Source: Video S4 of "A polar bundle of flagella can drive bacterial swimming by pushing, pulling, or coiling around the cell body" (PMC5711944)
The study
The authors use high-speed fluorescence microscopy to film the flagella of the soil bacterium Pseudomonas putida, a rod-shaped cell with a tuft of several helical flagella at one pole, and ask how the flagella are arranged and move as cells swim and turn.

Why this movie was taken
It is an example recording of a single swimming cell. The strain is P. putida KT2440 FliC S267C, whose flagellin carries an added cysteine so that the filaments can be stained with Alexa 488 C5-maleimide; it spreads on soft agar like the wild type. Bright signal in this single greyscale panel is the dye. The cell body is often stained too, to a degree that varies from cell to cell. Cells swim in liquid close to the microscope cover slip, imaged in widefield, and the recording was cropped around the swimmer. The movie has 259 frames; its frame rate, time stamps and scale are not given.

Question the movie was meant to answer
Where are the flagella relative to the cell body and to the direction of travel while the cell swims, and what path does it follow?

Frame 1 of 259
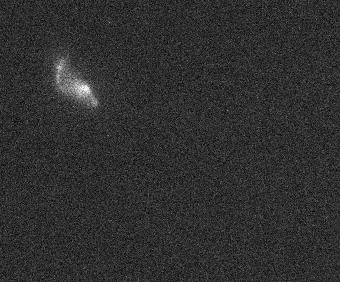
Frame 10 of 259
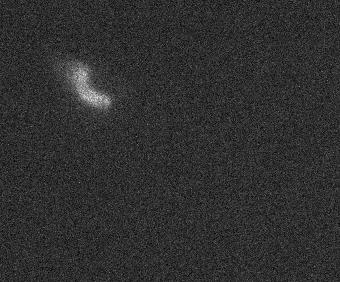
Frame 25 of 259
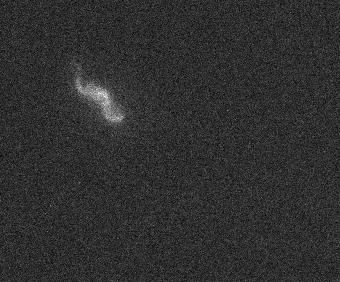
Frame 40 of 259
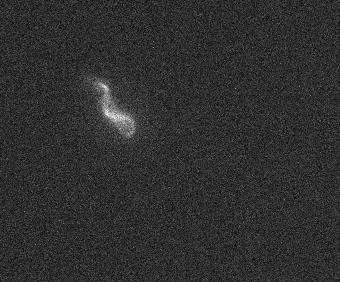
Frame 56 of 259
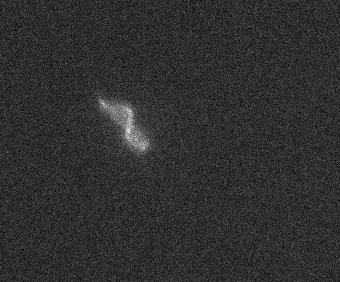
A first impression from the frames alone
Cell probably swims forward with its flagella wrapped around the body, trailing past the rear. Seen: no bundle projects ahead. A brighter oblique or zigzag strand lies over a dimmer, rounded front region (37, 40, 52, 59, 77) and continues into the thin trailing strand. Bends pass from near the leading end into that strand (60-66, 134-139, 159-168). Inference: the dim core is the body and the tuft is folded back over it from the leading pole, which is neither a plain pusher nor a plain puller. A rigid wobbling body should not carry a bend rearward. The bases are unresolved, so anchorage is inferred. The background names no such arrangement, and it would give a polarly flagellated cell a third way to swim.

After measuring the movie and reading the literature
Bacterium swims with flagella wrapped around itself
In this one filmed cell the stained flagella lie over the body and trail off behind it, and bends in them travel backwards as it swims forwards; this is the swimming mode the source paper announced and made this movie to show.

What this file cannot test comes first: no pole, flagellar base or separate body stain is visible, so that the flagella are rooted at the leading end is inferred. Everything measured concerns one cell.

The cell travels along its long axis. Ahead of its tip the light fades as it does beside the body, which fits blur; 18 of 170 frames rise above background there, against 170 of 170 at the tail. A brighter strand lies over a dim, straight core and continues into the thin tail. In 27 of 27 complete cycles the bends pass rearward through every step measured, from near the leading tip into the rear.

A rearward bend alone is not proof, because a wobbling rigid rod can show a phase shift. But a straight rod cannot exceed 180 degrees. Over the whole core the phase turns 361 degrees (346-373); over the front alone 189 (177-201), which does not exclude a rigid front by itself. The bright ridge swings 9-11 px inside an outline moving 3-5 px, except at the very tip, where they are equal.

Some checks did not help. In simulation the ridge and outline of a wrapped cell were not separable near the tip, and the static-core ratio of the real cell lay nearer the simulated pusher. The simulations are crude. The kymograph failed on the real pusher, S1, which differs in shape only: a straight dim front followed by a bright zigzag.

Other movies, judged by eye, show the state clearly in 2 of 5: S9, where a leading bundle comes to trail, and S11, where a strand lying along the body opens into a loop and stretches out behind. S5 is too noisy to count. The pusher and puller lack it.

The paper says all this outright. Its abstract announces the wrapped mode, its Results cite this video for it, Figure 2 shows and counts it, and the caption of this video reads 'Swimming with the flagella wrapped around the cell body'. Figures 3-5 and Supplementary Figures S2 and S3 show how the bundle enters and leaves the state. Later P. putida work labelled flagella and body separately and scored the same mode.

The observation is confirmed and the interpretation supported, about 97% for this cell. Nothing biological remains as new; the slip of about 16% of a wavelength per turn nearly follows from printed numbers.

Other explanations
1) Plain pusher with a wobbling stained body: about 0.01. For: tail behind, rearward wave, front-only phase interval includes 180 deg, static-core ratio near simulated pusher. Against: 361 deg over the core; ridge swings 9-11 px in an outline moving 3-5 px; real pusher S1 shows the zigzag confined behind a straight dim front. A shorter body (front third only) with tail from +2 px backwards would weaken the 361 deg test, but the straight core to -22 px in phase averages argues against it.
2) Strand rooted at the trailing pole and lying forward over the body: about 0.02. For: bases unresolved. Against: one unbroken wave through 27 of 27 cycles; S9 and S11; the authors' pole assignment.
3) Helical or flexing body: under 0.01. Against: straight core.
4) Aliased direction or display artefact: under 0.01. For: frame rate unknown. Against: about 6 frames per cycle with sharp bends; no repeated frames.

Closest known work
PMC5711944 (opened): nearest; same mode, strain and movie; differs only in that no kymograph of S4 is printed in its figures. PMC9374775 (opened, 27): scale-bar correction. PMC9765564 (opened in passages, 28): wrapped mode in P. putida with flagella and body labelled separately; differs in testing stators. PMC6158295 (opened in passages, 29): H. suis, wrapped bundles in a bipolar species. Search listings only, not opened: PMC12820085, PMC9021275, PMC7332011. Left as new: nothing biological.

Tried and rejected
Kymograph of pusher S1 did not resolve its wave (every second frame kept, thin bundle; axis 11-24 deg off travel), so only its shape is used. Static-core ratio: came out nearer the simulated pusher, so it is not used as support. Rigid-fit residual: weak separation (0.17 real, 0.18 wrapped, 0.07 rigid). Front-only phase span: interval 177-201 deg includes 180, so replaced by the whole-core span. Simulations used one parameter set each. Pole identity cannot be tested without a marker. Size in micrometres not claimed (no scale); handedness not attempted (focal side unknown).

